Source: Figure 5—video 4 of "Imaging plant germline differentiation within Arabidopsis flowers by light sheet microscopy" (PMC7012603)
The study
The authors set up live light sheet imaging of Arabidopsis thaliana flower buds. Buds are detached, their sepals removed to expose the anthers, and embedded in low melting point agarose with sugar-containing medium; the authors use this to film male and female germ cells and surrounding tissue.

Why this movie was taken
It tests whether the method is fast enough for short-lived events inside nuclei. It shows one layer of pollen mother cells (the male cells that enter meiosis) in zygotene, a stage of meiotic prophase I when homologous chromosomes pair. Green is ASY1:eYFP, a meiosis-specific protein of the chromosome axes, marking chromatin axes in the pollen mother cells; magenta is H2B:mRuby2, a histone marking somatic nuclei. Single two-colour panel, 10x detection objective, one image every 5 s, clock printed in minutes from 0 to about 20 min. Scale bar 10 µm.

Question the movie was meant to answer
What do the ASY1-marked axes inside pollen mother cell nuclei do over seconds to minutes in zygotene, and can light sheet imaging record it?

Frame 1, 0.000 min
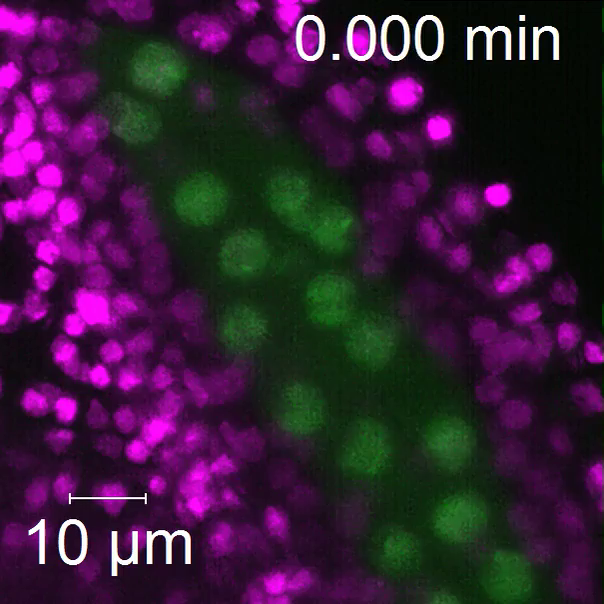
This is an anther lobe in which pollen mother cells fill the locule, about fifteen nuclei lying two to three abreast in this plane, enclosed by the somatic wall that supports them. The meiocytes have ASY1 in large, round nuclei 6–7 µm across and carry only faint H2B signal. The wall cells carry strong H2B in smaller, crowded nuclei and show no clear ASY1, as expected for a meiosis-specific protein. The larger, dimmer H2B nuclei bordering the locule are probably tapetum, the layer that nourishes the meiocytes, though depth also dims them.

ASY1 is a HORMA-domain protein that binds the axes from which chromatin loops extend, and it promotes recombination and pairing of homologues. In zygotene, homologues align and begin to synapse, and ASY1 is depleted where they do (PMC4504720). In Arabidopsis zygotene, centromeres move at about 0.1 µm/s, twice the somatic speed, and this needs the envelope proteins SUN1 and SUN2 (PMC11252379). In other organisms such proteins pass cytoskeletal pulling to envelope-attached telomeres, which may help partners meet or resolve entanglements. Sampling every 5 s tests whether such motion can be seen here.

At time zero, ASY1 fills the nuclei in a mottled pattern, with brighter patches in some, consistent with axes packed through the nucleus. Single axes are not resolved at this magnification, and one frame cannot show movement.

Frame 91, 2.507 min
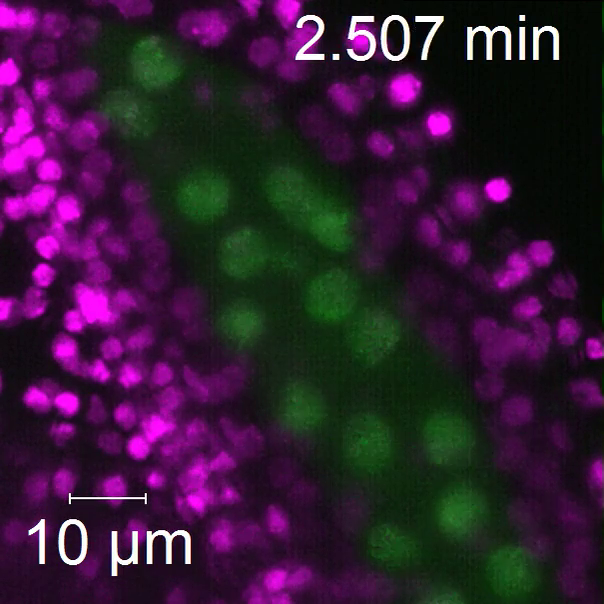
The meiotic chromosomes are moving inside their nuclei, while the surrounding somatic chromatin stays almost still. The clearest sign is in the lowest fully visible meiocyte, where a bright ASY1 focus slides about 4 µm around the nuclear edge in the first minute, roughly 70 nm/s, and then lingers on the side facing the outer wall. Centromeres in Arabidopsis zygotene average about 100 nm/s (PMC11252379), so this could be an axis cluster carried along the envelope.

Other nuclei change in their own ways. The uppermost meiocyte opens an ASY1-poor notch toward the outer wall by about 1 min, with bright foci on its margin, and a mid-locule nucleus goes from a cleft pattern through a pointed, then squared outline to an even fill. The H2B nuclei keep their shapes and arrangement, sharing only a drift of about 0.5 µm, so neither drift nor a common focus change explains this.

Some whole nuclei also shift: one near the lower end of the locule moves about 1 µm toward the inner wall and looks broader. Cytoskeletal pulling on envelope-attached telomeres could stir the axes and shift nuclei, but neither telomeres nor cytoskeleton is labelled. ASY1 shows no stepwise loss, so the signal gives no evidence of stage progression.

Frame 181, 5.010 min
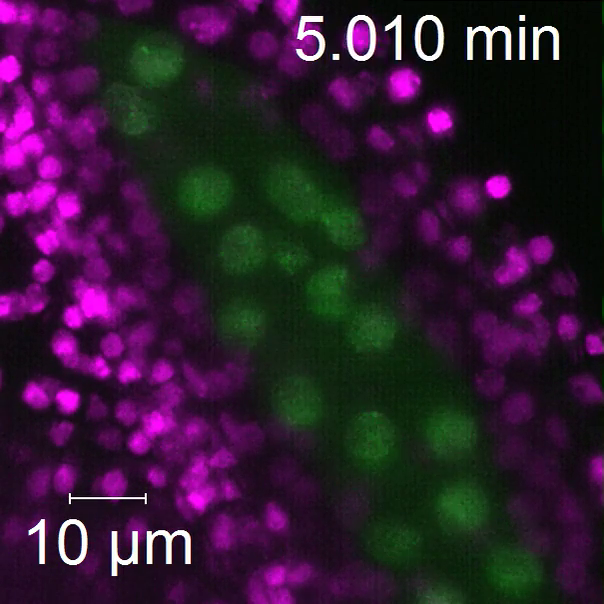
Meiocyte nuclei keep changing individually, and some contents now move through the optical plane as well as within it. Mid-locule, a faint ASY1 haze present from the start sharpens into a compact spot by about 3.7 min, stretches into a short streak, then broadens into a grainy patch about 4 µm across. This is probably the cap of a nucleus lying just out of the plane, with either the whole nucleus or only its chromosomes rising into focus. The neighbouring nucleus by the outer wall shifts about 1 µm toward it and rearranges its ASY1 into spots around darker areas, against a shared drift of under 0.5 µm, while H2B nuclei keep their shapes and spacing. A tissue-wide focus change is therefore an unlikely explanation.

Axes also travel inside nuclei. In the uppermost meiocyte an ASY1 focus on the margin of the notch can be followed through this whole interval. It climbs outward along the notch until it stands at the nuclear edge near 4 min, then brightens and slides back along the rim. A dark cleft also reappears in a mid-locule nucleus. Such a persistent peripheral focus could be an axis end or clustered chromosomes near the envelope, where cytoskeletal pulling would act.

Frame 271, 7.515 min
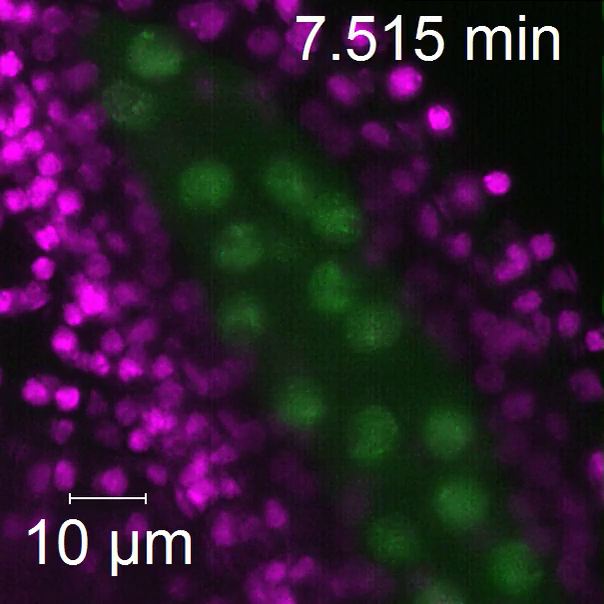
Meiocyte chromosomes keep stirring, and at least some of the motion reverses. The mid-locule ASY1 patch spreads, loses its bright spot within about a minute and is only haze by 7.5 min, while its neighbours stay sharp. That fits a nuclear cap, or its chromosomes, dipping back out of the plane rather than ASY1 loss.

The fastest movement is in the uppermost meiocyte. Its rim focus stays at the edge until about 5.7 min, then crosses some 3.5 µm of the nucleus in about 40 s and fades as the notch fills. Around 90 nm/s, this lies close to the mean centromere speed reported for Arabidopsis zygotene (PMC11252379). Other nuclei open ASY1-poor notches: a mid-locule one extends an arm of ASY1 around a notch from about 5.2 to 6.9 min, and the meiocyte next to the cap gathers its axes around an indentation that is clear near 7.1 min. These may be nucleoli, which lie at the nuclear periphery in Arabidopsis zygotene, exposed as chromatin moves past.

The second nucleus from the top shifts by about 1 µm and the upper pair near the wall by less, against a drift of about 0.5 µm for the H2B nuclei, which keep their shapes. This favours forces within the meiocytes, probably cytoskeletal, though rotation and axis movement cannot be separated in one plane.

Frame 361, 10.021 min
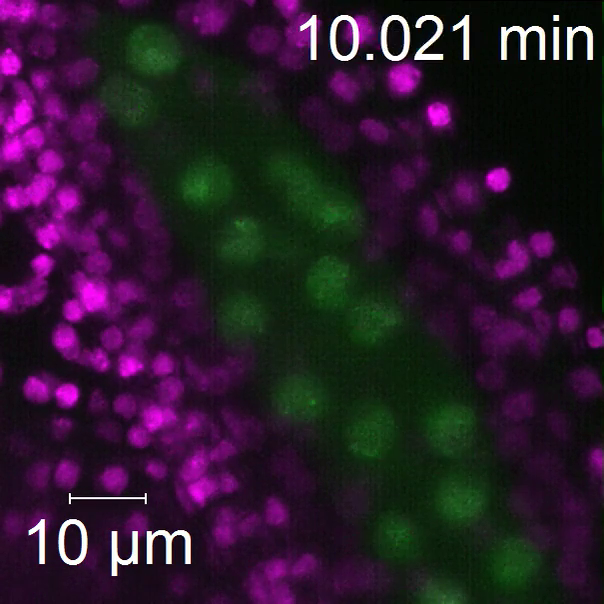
Axes keep reshuffling in most meiocytes, and the dark notches prove temporary. A lower meiocyte holds an ASY1-poor notch on its inner side until about 9 min and is round by 10 min. A mid-locule nucleus near the outer wall is most deeply indented at about 9 min, with mottled streaks around the gap, and has nearly filled by 10 min. If the notches are nucleoli, chromatin may have slid over them, or they may have turned out of the plane.

Bright ASY1 foci behave in two ways. In the uppermost nucleus they are brief: an edge spot is lost by about 8.2 min, another shows near 9.25 min and has gone by 9.5 min. In a lower meiocyte near the inner wall, by contrast, one focus persists from about 8.9 min to the end of the interval while moving about 2 µm from the middle toward one side. A focus that keeps its brightness while it travels looks like a moving axis cluster, and the speed of the brief ones argues against ASY1 loading or removal.

H2B nuclei share only a drift of about 0.4 µm and keep their arrangement, again placing the motion within the meiocytes. ASY1 has dimmed by about a quarter since the start, but H2B has dimmed as much, so bleaching is the likely cause and the stage has not visibly changed.

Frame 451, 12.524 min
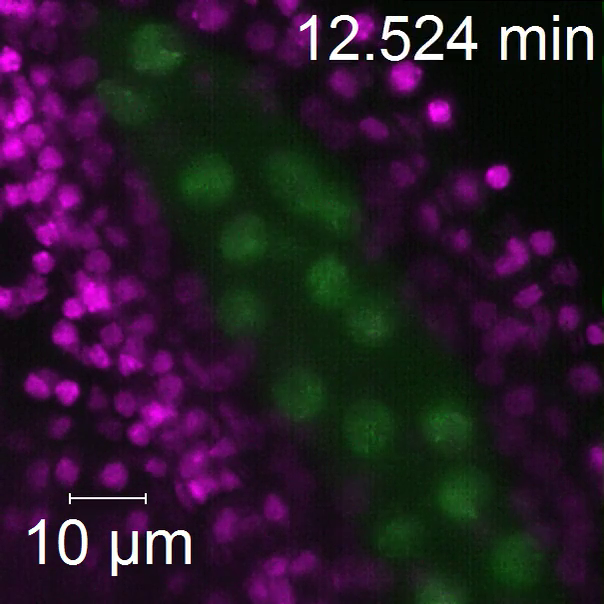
Meiocytes keep stirring their chromosomes, and ASY1-poor notches now return in nuclei other than those that lost them. The uppermost meiocyte reopens its notch from about 11 min, on the same outer-wall side as before, and by 12.5 min a bright streak lies on its margin. A lower nucleus near the outer wall gathers ASY1 into a band above a darker zone around 11 min, and the next one down pushes out a bright rim focus that lasts from about 10.8 to 12.4 min. Axes are probably moving past an excluded body, perhaps the nucleolus. Reopening on the same edge would suit chromatin withdrawing from a body that stays in place. In Arabidopsis, envelope markers stayed still while centromeres moved (PMC11252379), so turning of whole nuclei seems less likely.

The ASY1 focus in the meiocyte near the inner wall reaches the nuclear edge by about 10.5 min and stays close to it for more than a minute. Another lower nucleus flashes a rim spot between about 10.5 and 11 min. The dim second nucleus shows a short internal streak that tightens into a spot by about 11.8 min, then stretches toward the wall, so its envelope may be deformed or it may be tilting. Near the bottom, a compact nucleus becomes broader and dimmer, probably by leaving focus.

H2B nuclei again share only 0.3–0.4 µm of drift. Most meiocytes keep their ASY1, giving no sign of a stage change.

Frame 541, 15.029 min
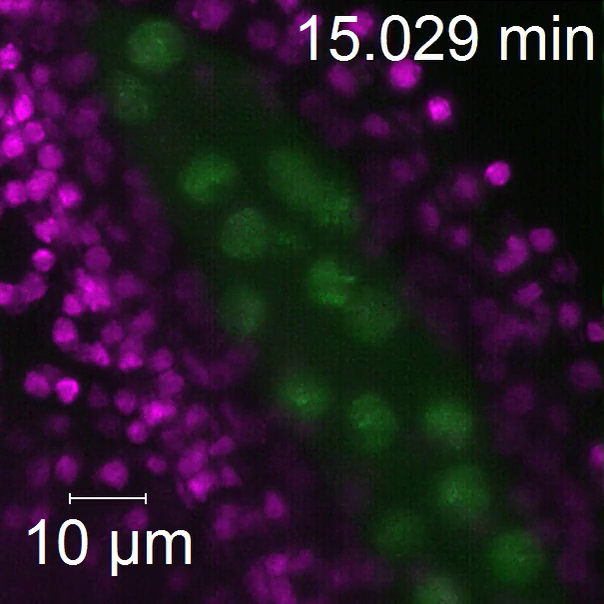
Axes in one mid-locule meiocyte open from a fairly even fill into separate strands, the clearest internal reorganisation so far. Its ASY1 curves around a notch from about 13.4 min and splits into two bands, and by 15 min a finger-like streak from the upper band reaches toward the outer wall. These are probably axis bundles beside an excluded body such as the nucleolus. Meanwhile its lower neighbour broadens and dims, probably by tilting or leaving focus.

Notches again switch between nuclei: the uppermost meiocyte's notch fills between about 14 and 14.5 min, while the third nucleus becomes bean-shaped. As the uppermost notch closes, its edge focus is not lost but travels inward, about 3 µm in just over a minute, as if the axes that had bordered the gap were moving across it. A lower meiocyte does something similar, gathering ASY1 into a bright arc at its rim from about 13.4 min that has moved inside the nucleus by 15 min. The stretched second nucleus rounds up and shifts about half a micrometre away from the wall, so its deformation or tilt was reversible. A faint grainy patch also returns where the earlier mid-locule cap dipped away, supporting repeated movement through the plane.

H2B nuclei share only about 0.4 µm of drift, and ASY1 remains in most meiocytes, consistent with continued stirring, probably cytoskeleton-driven, within the same stage.

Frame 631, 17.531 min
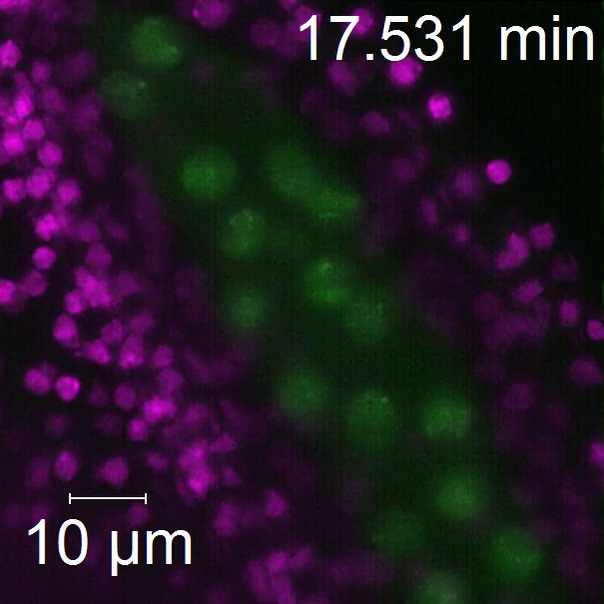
The strands that opened in the mid-locule meiocyte do not last, so its axes are still being rearranged rather than settling into a stable layout. Its finger-like ASY1 streak pulls back by about 15.7 min and reaches out again near 16.4 min. By 17.5 min it has collapsed into a compact spot, facing a bright arc along the opposite edge. Axis bundles have probably swung around an excluded region, perhaps the nucleolus.

Streaking now appears elsewhere. A lower meiocyte lines up its ASY1 as a straight band along a notch on its inner side between about 15.6 and 16.6 min, the side where it was notched earlier. The lower nucleus of the upper pair changes from grainy to elongated bands reaching toward the outer wall. The bean-shaped third nucleus fills out and is round by about 16.7 min, another reversible notch. The uppermost nucleus reopens its outer-wall notch by about 17.3 min and shows a focus on its margin at 17.5 min. Small ASY1 foci near the edges of several nuclei could be axes close to the envelope, though without a telomere marker their attachment is unknown.

The second nucleus shifts back toward the wall by no more than about 1 µm, and the grainy cap fades to haze again by about 16.3 min. H2B nuclei drift together by only 0.3 µm, and ASY1 persists in the meiocytes, so motion continues without a visible stage change.

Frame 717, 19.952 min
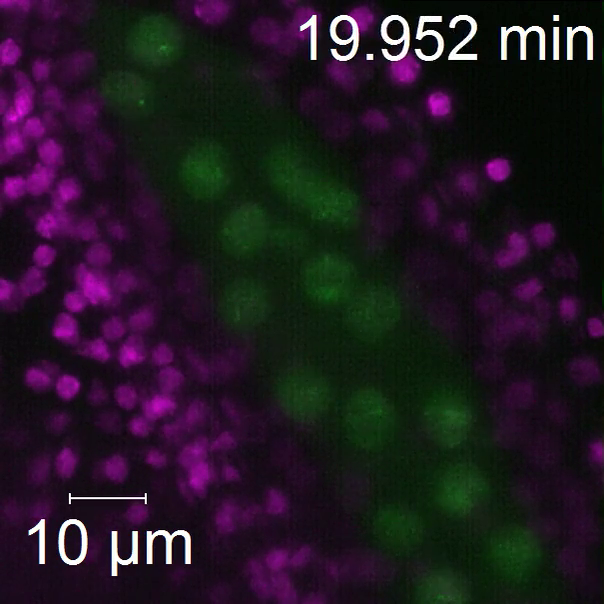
Meiocytes are still stirring their axes at the end of the recording, but some structures now hold their place for minutes. The uppermost nucleus keeps an ASY1 focus on the margin of its notch from 17.5 min almost unmoved until about 19.7 min, when the notch starts to fill and the focus moves inward. The mid-locule nucleus moves its compact spot around and loses it after about 19.2 min, while the arc along the opposite edge remains. A cluster can thus be held for a time and then released, although what holds it is not labelled.

Elsewhere patterns are brief. The bands in the lower nucleus of the upper pair break up into grains. The third nucleus shows short streaks near 18.7 min that have softened by the end, and a dim nucleus near the bottom brightens in its middle around 18.7–19 min and dims again. A sharp spot is present near the rim of the second from about 19.2 min. These may be axis ends or clusters near the envelope.

Some nuclei shift by nearly 1 µm, while H2B nuclei share only about 0.3 µm of drift. Over 20 min, ASY1 persists while its arrangement keeps changing, consistent with zygotene chromosome movement, probably cytoskeleton-driven. Light sheet imaging captures this motion, but one plane with unresolved axes cannot separate axis sliding from nuclear rotation, or show homologues pairing.

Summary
Pollen mother cells fill this anther locule, with ASY1 on their chromosome axes, while H2B marks the surrounding wall. In zygotene, homologues align and begin synapsis. In Arabidopsis, chromosomes move quickly at this time through the envelope proteins SUN1 and SUN2 (PMC11252379).

Meiocyte axes moved throughout, at a steady overall pace. Bright ASY1 foci could be followed for up to about 4 min: one slid 4 µm around a nuclear edge in the first minute, another crossed 3.5 µm of the uppermost nucleus in 40 s near 6 min. Between about 3.7 and 7.5 min a probable nuclear cap entered and left the plane, and was faintly back at 15 min. ASY1-poor notches, perhaps nucleoli, opened and closed in different nuclei. Around 15 min one mid-locule meiocyte drew its axes into bands and a finger-like streak, which became a spot and arc by 17.5 min; only the arc remained at the end. Single nuclei shifted by up to about 1 µm in most 2.5-min intervals.

Wall nuclei kept their arrangement, sharing a drift of roughly 3 µm over 20 min. Nuclear ASY1 dimmed by a little over a third and H2B by nearly half, so bleaching can account for the loss and no stage change was evident.

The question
The movie answers partly. Light sheet imaging can record this activity: the ASY1 pattern inside a nucleus is largely reshuffled within about a minute (image correlation falls to about 0.5), while H2B patterns hardly change (0.93). The best evidence is the cap at 5.01 min, absent at 0 and reduced to haze by 10.02 min; the streak at 15.03 min, gone by 19.95 min; and the moving foci, at roughly 70–90 nm/s in their fastest runs. That is near the 106 nm/s mean of zygotene centromeres (PMC11252379).

What single axes do remains unclear. They are not resolved, and one plane cannot separate axis sliding from nuclear rotation or local movement in depth. Pairing, telomere attachment and the force source are not shown.

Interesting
1. Neighbouring meiocytes move out of step: their bursts of change are no more correlated than chance. Male meiocytes can share many channels, over a hundred per cell in tobacco (PMC8138938), so forces may be generated locally in each cell. The asynchrony is fairly certain, its cause a guess. Volumetric tracking with actin and microtubule markers, inhibitors and SUN or KASH mutants would test it.

2. Notches reopen at the same edge of a nucleus, as in the uppermost one and a lower one, facing different ways. Published envelope markers stayed still while centromeres moved (PMC11252379), so chromatin may slide on and off a fixed, off-centre nucleolus; rocking of the nucleus is the alternative. Recurrence is clear; sliding is moderately likely. A nucleolar marker such as fibrillarin, with an envelope marker, would separate them.

3. A diffuse signal in the ASY1 channel fills the locule between nuclei but not the wall. In another anther from this study, such signal rose as ASY1 accumulated, which argues against autofluorescence alone. Wild-type ASY1:GFP was reported as exclusively nuclear, with a cytoplasmic pool in pch2 mutants (PMC6996576), so light from nuclei above and below is the likelier source. Confidence is moderate; confocal sections, and photobleaching the cytoplasm or nucleus, would test it.

